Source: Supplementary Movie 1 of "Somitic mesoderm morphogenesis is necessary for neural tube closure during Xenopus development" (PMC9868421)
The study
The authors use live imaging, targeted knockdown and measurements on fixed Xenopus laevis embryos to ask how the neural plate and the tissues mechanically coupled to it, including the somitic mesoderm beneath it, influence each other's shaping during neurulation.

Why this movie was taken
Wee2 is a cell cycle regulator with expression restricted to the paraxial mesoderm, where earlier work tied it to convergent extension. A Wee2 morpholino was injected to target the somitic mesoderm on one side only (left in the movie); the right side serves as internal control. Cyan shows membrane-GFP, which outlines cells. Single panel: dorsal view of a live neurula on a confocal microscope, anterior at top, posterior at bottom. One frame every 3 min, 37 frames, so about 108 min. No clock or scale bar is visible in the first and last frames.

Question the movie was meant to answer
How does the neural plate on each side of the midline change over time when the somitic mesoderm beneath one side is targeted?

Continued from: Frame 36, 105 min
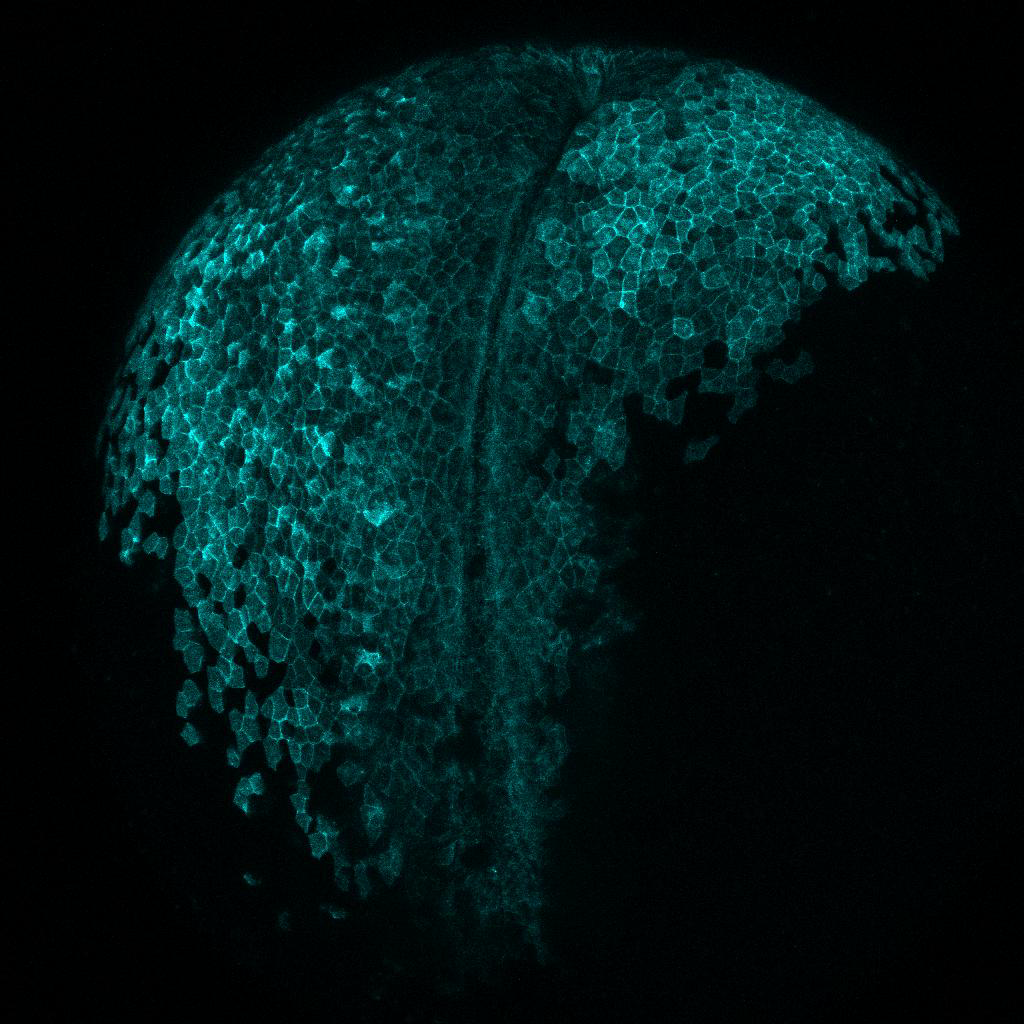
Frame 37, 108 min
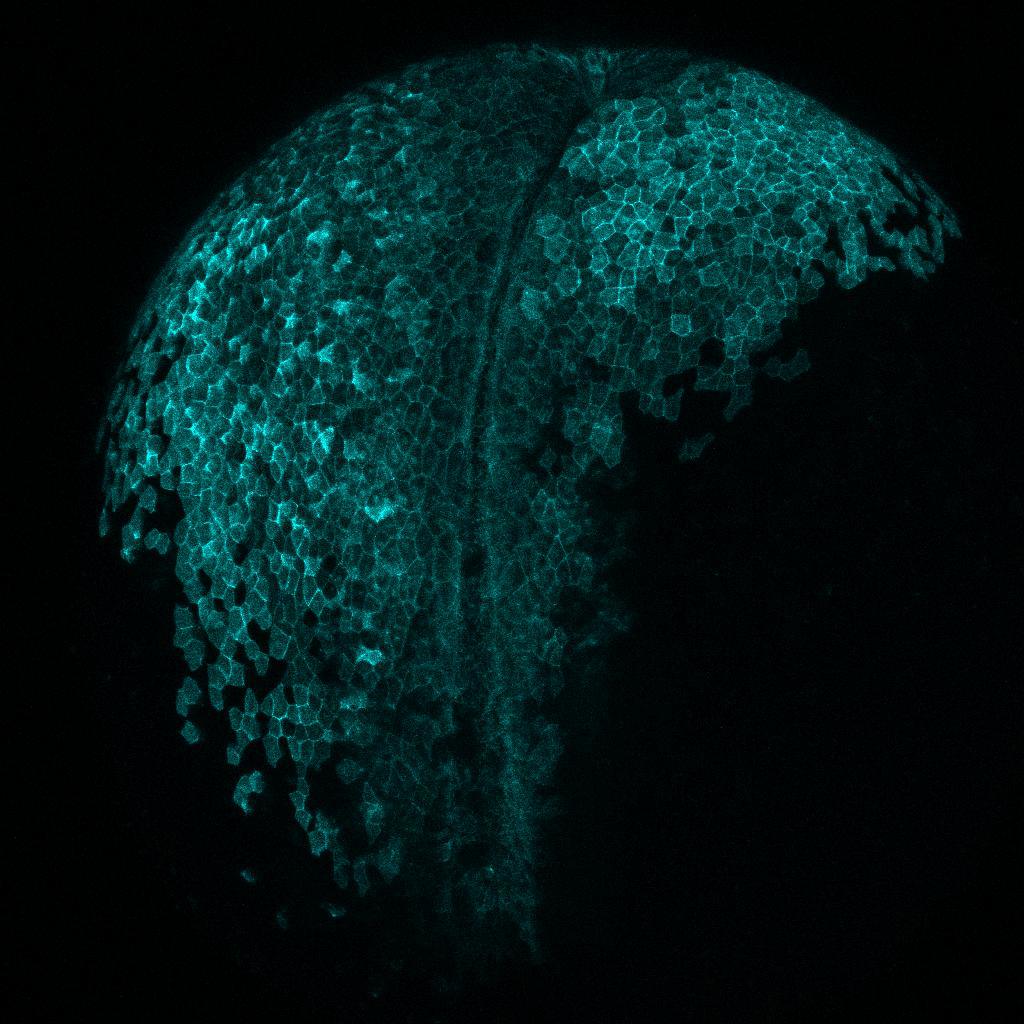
The system barely changes over these last 3 minutes, but what it does fits the earlier trend. Control epidermal cells inch medially and anteriorly, while morphant cells slip anteriorly with almost no medial progress. The trunk groove edges slightly further toward the morphant side, and posterior control tissue keeps drawing in. The anterior ridge again creeps the opposite way, so some turning of the axis probably persists.

The groove stays open as a thin slit, with its floor still exposed in the mid-trunk, so the movie ends before visible fusion. Over the whole sequence, both sides fold and approach the midline. In the trunk the morphant side appears to fall behind from about 60 min and to stall late, but the midline slides toward it over the same period; measured from midline tissue, total inward movement of the two flanks is nearly equal. A mild late control lead is possible, because placing the midline slightly differently makes either side the faster one. Poor convergence of the Wee2-targeted mesoderm could contribute to the displaced seam, but neither that layer nor its cell divisions can be seen, and one embryo cannot separate this from tilt or twist.

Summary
Neural tube closure combines plate narrowing, fold bending and movement of the flanking epidermis. From other work, posterior plate cells intercalate, apical constriction bends the plate later, and the epidermis follows passively (PMC9340557), while the mesoderm beneath converges and extends. Here the plate starts broad with a shallow trough (0 min). By 30 min the trough has narrowed and its borders have become nearly parallel as folds form on both sides, with the posterior plate lagging. Until about 45 min the morphant border and flank advance at least as far as the control side, helped by an early roll.

From about 60 min the trunk pattern reverses. The control border and epidermis keep moving medially across the view, while the morphant border slows, then moves outward by 105 min. The trunk midline slides toward the morphant side over the same period, and relative to it both flanks keep drawing in. Anteriorly the reverse holds, with the morphant flank advancing further. Over the movie the trunk surface lengthens by a little over a quarter on the morphant side and slightly more on the control side. By 108 min the groove is a thin slit without visible fusion, bowed toward the morphant side in the trunk and slanting toward the control side at the anterior ridge.

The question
Partly answered. Both sides narrow and fold, so targeting Wee2 does not block closure on the morphant side. From 60 to 108 min the trunk groove shifts toward the morphant side and the morphant border and epidermis appear to stall, which would fit weaker convergence there.

However, most of that stall disappears when movement is measured from midline tissue: total inward movement of the two trunk flanks is then nearly equal, with at most a mild late control lead. The midline is unmarked, and a small error in placing it makes either side the faster one. The authors describe closure over the morphant mesoderm as defective. In their companion view of this embryo the morphant boundary cells hardly advance, but that view largely follows the morphant flank and so removes its own movement. The displaced midline could itself come from unequal pull. One embryo with turning or twist, and no view of mesoderm or divisions, cannot establish cause.

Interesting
First, the trunk groove bows toward the morphant side (90 and 108 min). Reduced extension there alone would more simply bend the axis the other way, and surface lengthening differs only slightly between sides, so unequal mediolateral forces may contribute. Confidence is low, because turning of the axis and roll can also produce the shape. Marking notochord and somites, and repeating with control morpholino and Wee2 rescue, would test this.

Second, epidermal cells at the anterior ridge fan toward a shrinking focus that moves toward the control side (30 to 108 min). They may be stretched by the closing folds or pulled by a contractile ridge. I am confident of the convergence but not the force. Laser cuts with actin and myosin reporters would distinguish these.

Third, a curved slit beside the posterior plate on the morphant flank (clear by 45 to 60 min) lies along the plate-epidermis boundary and grows out of weakly labelled cells present from the start. It could be boundary cells stretching, fold bending, or buckling over abnormal mesoderm. Confidence is low; optical cross-sections compared with uninjected siblings would help.

